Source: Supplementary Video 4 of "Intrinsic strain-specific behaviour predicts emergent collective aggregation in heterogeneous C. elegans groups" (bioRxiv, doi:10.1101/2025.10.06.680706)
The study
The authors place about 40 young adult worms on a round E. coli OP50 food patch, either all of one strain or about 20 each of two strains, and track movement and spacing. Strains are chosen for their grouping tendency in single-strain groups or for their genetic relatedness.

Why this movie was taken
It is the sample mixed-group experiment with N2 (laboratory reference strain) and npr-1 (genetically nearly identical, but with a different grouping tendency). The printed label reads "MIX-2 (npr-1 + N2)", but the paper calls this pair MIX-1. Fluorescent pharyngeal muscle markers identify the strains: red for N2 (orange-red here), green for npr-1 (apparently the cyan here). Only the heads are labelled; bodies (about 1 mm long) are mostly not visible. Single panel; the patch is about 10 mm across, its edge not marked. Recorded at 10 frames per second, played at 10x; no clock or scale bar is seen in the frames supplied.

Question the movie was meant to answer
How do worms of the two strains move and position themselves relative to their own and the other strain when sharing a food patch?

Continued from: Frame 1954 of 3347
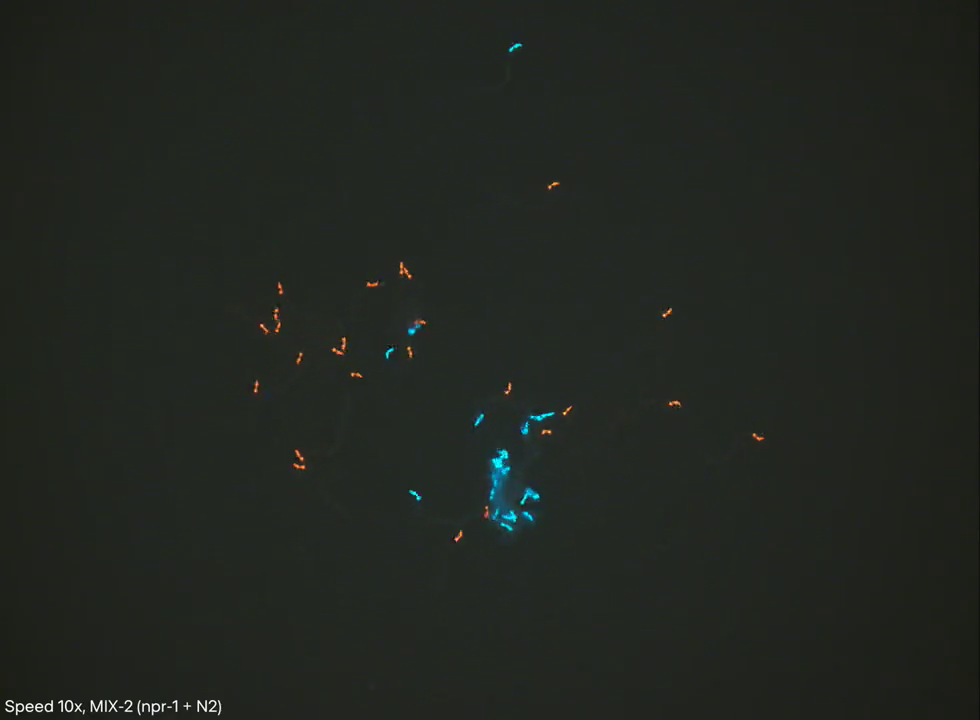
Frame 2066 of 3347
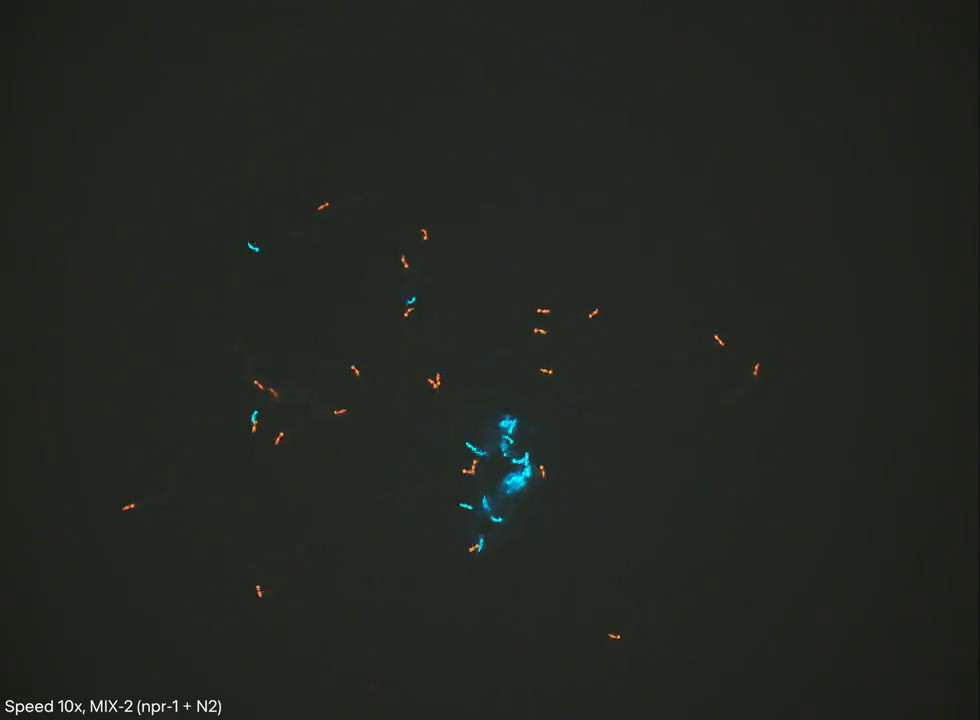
The npr-1 aggregate persists and now gains members, as worms from a small group just above it and a stray from its side are absorbed. All but about three npr-1 heads now lie in or beside it. It packed, opened into clusters joined by strings of heads, then contracted around a dense, hazy knot with a loose tail. Staying in one area while being rearranged fits npr-1 worms that keep moving but probably turn back at the margin, although a favourable food spot is not excluded.

One or two N2 heads again entered the lower and then upper clump, yet none is clear inside now. Four or so lie along its margins, one touching an npr-1 head at the tail, while most N2 have spread more widely.

Three npr-1 worms stayed out. Two moved only locally among N2, repeatedly meeting them; the far-ranging one returned toward the patch but passed on to the N2 side, so retention probably acts mainly near the clump rather than drawing npr-1 from a distance.

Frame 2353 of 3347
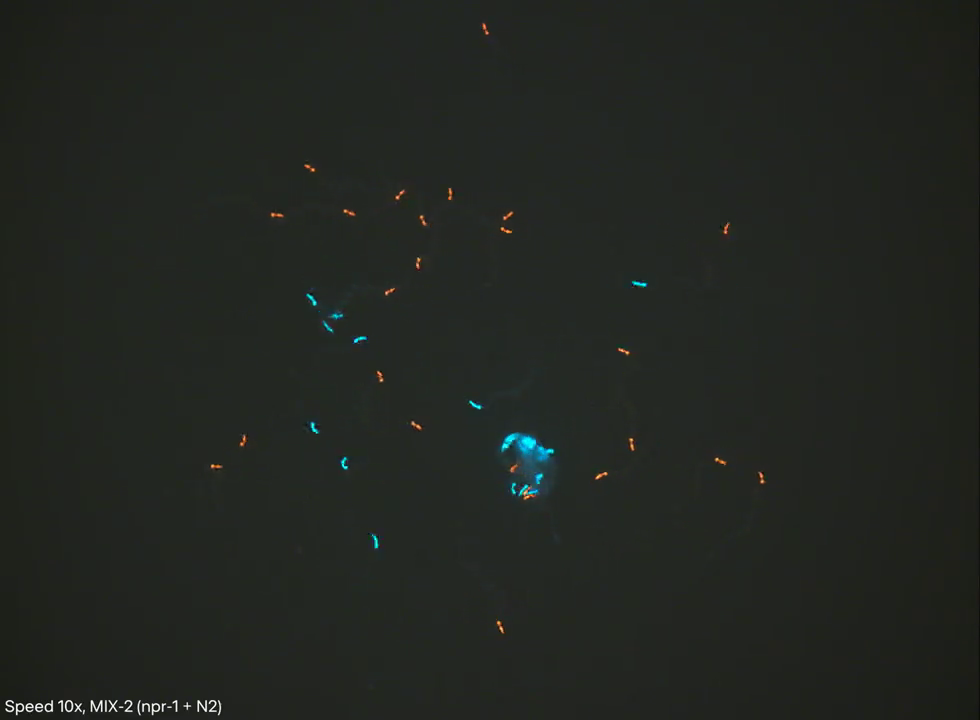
The npr-1 aggregate has become smaller but tighter, so the gain in members I noted did not last. It first split into three knots, loosened, then closed up and now forms a compact, hazy ring of roughly ten npr-1 heads in about the same area. Meanwhile about nine npr-1 heads are outside it, up from three: some knotted with N2 in the upper lawn, some left in a mixed file with N2, and others crossed the upper lawn in a loose line, four of them now gathered away from the clump. Any turning back at the margin is therefore leaky, and departing worms may form new company, perhaps by following one another.

N2 heads were in or against the npr-1 knots throughout, two or three on average and up to five, and were four to five times as dense there as just around the clump; about three now lie inside the ring. This is more than chance crossing would give: some N2 may stay, newcomers may keep replacing those leaving, or both strains may favour that spot. Still, about 22 N2 remain outside and widely spaced, so the clump holds only a small share of the N2 population at a time.

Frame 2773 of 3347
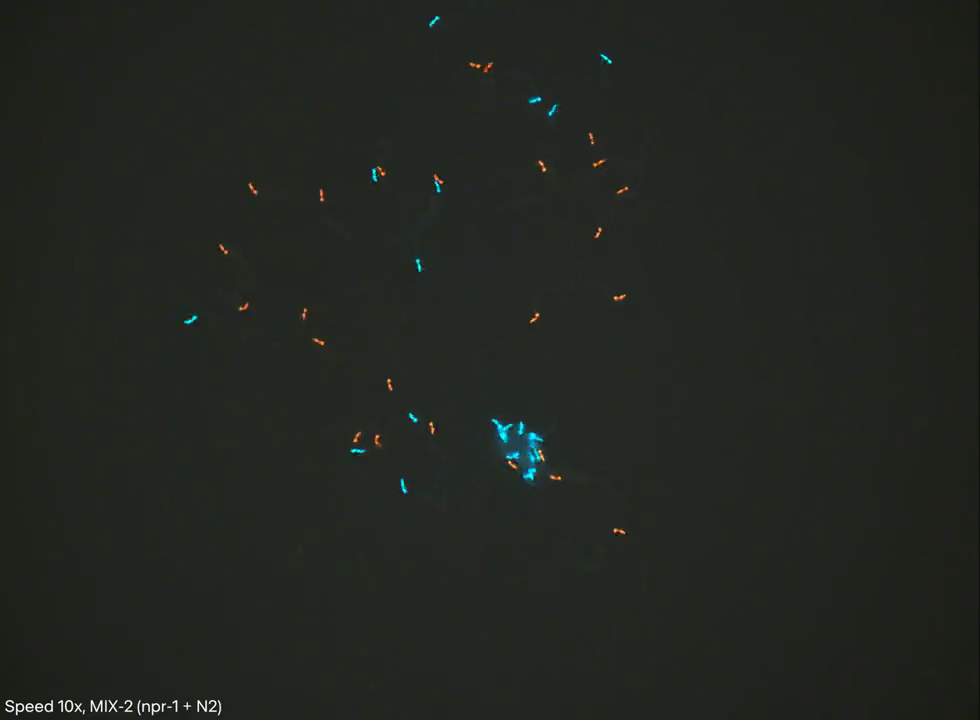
The npr-1 worms still hold their aggregate in place, but it retains only about half of them. It stretched, split into knots, packed tightly, opened into a loose cluster and has partly closed again, with roughly ten heads in or beside it. About 11 npr-1 heads are outside, widely spread, so the rest have not been drawn in. The four that had gathered apart soon separated, giving no sign of a lasting second clump.

N2 worms gathered in the upper lawn, first as a small group, then as a mixed file and knot with several npr-1 heads, before spreading again. This brief grouping shows that N2 can cluster away from the main clump; shared food or following one another could explain it. Such regrouping also means N2 are not simply feeding in place, as I tended to assume.

One or two N2 usually lay in or against the clump, and two are inside now. That keeps N2 more than twice as dense there as just around it, but below their earlier peak, so N2 presence recurs without building up, whether by brief stays or turnover.

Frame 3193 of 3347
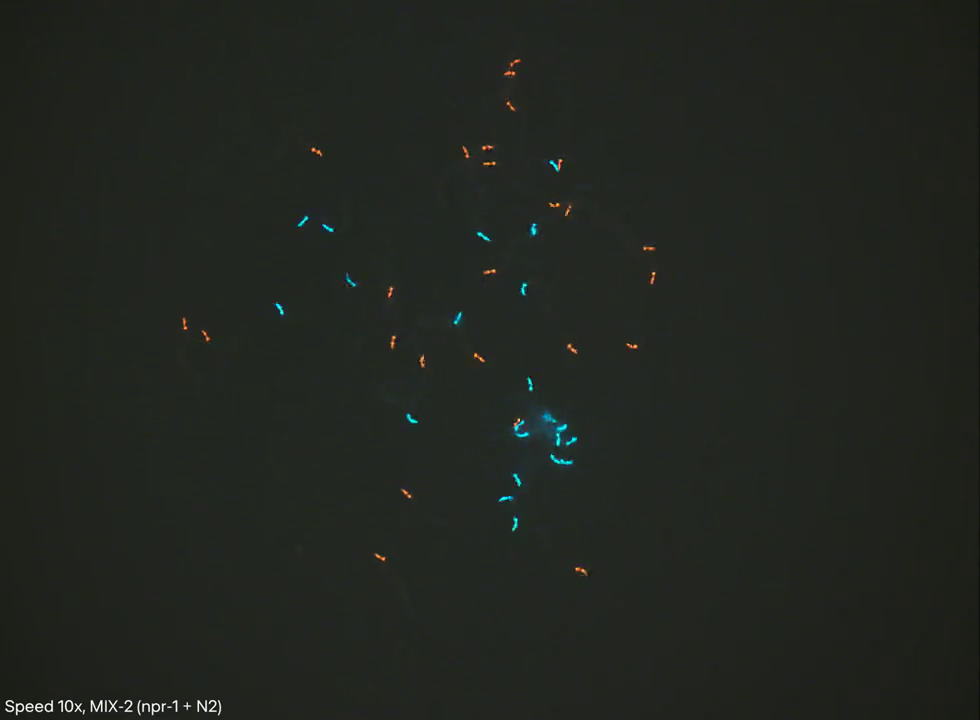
The npr-1 worms still hold their aggregate in much the same place, but it is opening up. It tightened into a ring, stretched into two knots, packed at one end, then split into arcs. About eight or nine heads now lie loosely around its hazy centre, with three more strung out just below.

The two N2 inside earlier are no longer evident once the ring formed, and no N2 was clear within it for much of the interval; one now overlaps an npr-1 pair at its edge. This favours brief N2 stays over lasting residence, although hidden heads remain possible.

Outside, npr-1 and N2 travelled in a mixed file, and a few npr-1 knotted around an N2 before separating. Later npr-1 and N2 heads lined up toward the clump, consistent with shared tracks and perhaps some npr-1 recruitment. Yet about ten npr-1 remain spread among N2, which form only small, changing groups. Retention of npr-1 therefore looks local and leaky, probably reflecting turning at the clump margin rather than long-range attraction.

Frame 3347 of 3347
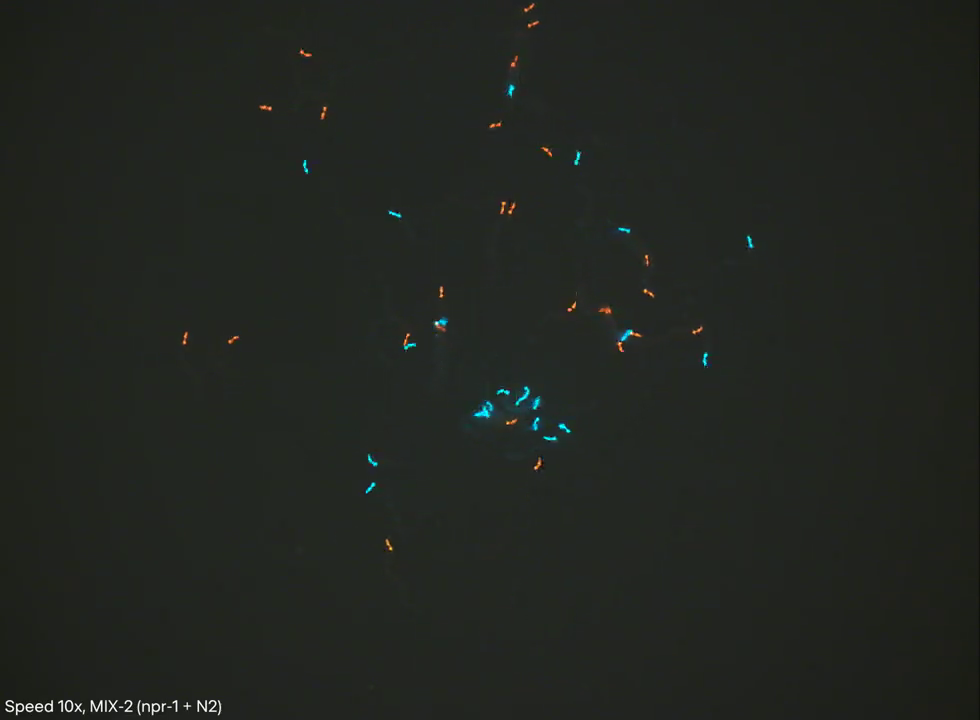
The npr-1 worms end the movie still holding their aggregate, having packed it again, so the opening I noted was only one more phase. They drew into a dense, hazy mass, tightened into a ring, then thinned to separated knots and now form an open ring of about nine heads. About 12 other npr-1 are scattered across the lawn, so retention remains strong locally but incomplete. Probable turning at a low-oxygen margin could explain this, though a favoured food spot could too.

An N2 lay in or against the clump in most samples, and one is inside now with another just below. This weakens my case for brief stays: one N2 may have lingered, or others replaced it.

Outside, a mixed group formed and dispersed, and single npr-1 heads now touch or overlap one or two N2 at three sites. Most N2 remain spread out. The strains therefore mix freely in small contacts, while only npr-1 worms build and sustain a large clump; nearly all N2 keep their dispersed habit.

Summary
NPR-1 signalling probably sets how long a worm stays near others. In other work, npr-1 worms crawl faster than N2 when alone, slow down and reverse more among neighbours, and probably steer toward them, while N2 respond less; low oxygen inside clumps is the likeliest cue (PMC6522220). I give times as frames. If every recorded frame had been kept the movie would span 5.6 min, but lone npr-1 worms would then crawl well above the roughly 0.35 mm/s reported as fast for these strains, so frames were probably dropped and the real span is longer.

Both strains began dispersed and intermingled (frame 1). About half the npr-1 worms then held a fluid, almost pure clump at one site (to 687), which dissolved into mixed knots (841). New npr-1 clumps formed and broke up (995–1345). A chain rebuilt at 1527, and an aggregate then persisted in roughly one area to the end. All but about three npr-1 heads were in or beside it at 2066, but only about half at 2773, and about nine formed an open ring at 3347. N2 stayed mostly dispersed, with a few in or against the clump at most times.

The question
Position is clear: npr-1 worms gather mainly with their own strain, while most N2 remain outside and scattered (frames 687, 1527, 2066, 3347). Separation is incomplete. Small mixed contacts recur (841, 3347), many npr-1 roam among N2, and N2 are not kept out of the clump: they were about three to five times as dense in it as just around it at 1527–1646 and 2066–2353, and near chance at 1646–1954 and after 2773. Its purity thus mainly reflects npr-1 gathering.

Movement is partly clear. From about 1441, lone npr-1 heads moved roughly twice as far between samples as lone N2. Turning and length of stay were not followed. In the single-strain movies, N2 alone never build a lasting clump, and npr-1 alone keep clumps at more than one site. Each strain thus broadly keeps its own habit here, but one movie each, with twice as many worms of that strain, cannot show whether either changed the other.

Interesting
1. The npr-1 aggregate stayed in about one area from 1527 while changing shape and size, and no comparable second clump lasted, unlike in the npr-1-only movie. Having half as many npr-1 worms, leaky retention, or a rich food spot could do this. I am confident of the persistence, but not the cause. Mapping oxygen and bacterial density, or removing the clump to see whether it re-forms there, would test it.

2. N2 concentrated in the clump during some periods and not others. Brief holding by npr-1 neighbours, turnover, or a shared liking for that food would each do it. Confidence is moderate that the rise is real, because only a few worms are involved, and low about its cause. Following individually marked N2 through entry and exit would separate these.

3. Dispersed worms of both strains occupied a different part of the field by the end (1 versus 3347), mostly after about 1800, while the clump shifted much less. Plate movement cannot explain this, since the clump would have moved too. They may be leaving depleted food, which is thought to drive swarming in npr-1 groups (PMC6522220). The shift is clear, the explanation a guess. Fluorescent bacteria would test it.

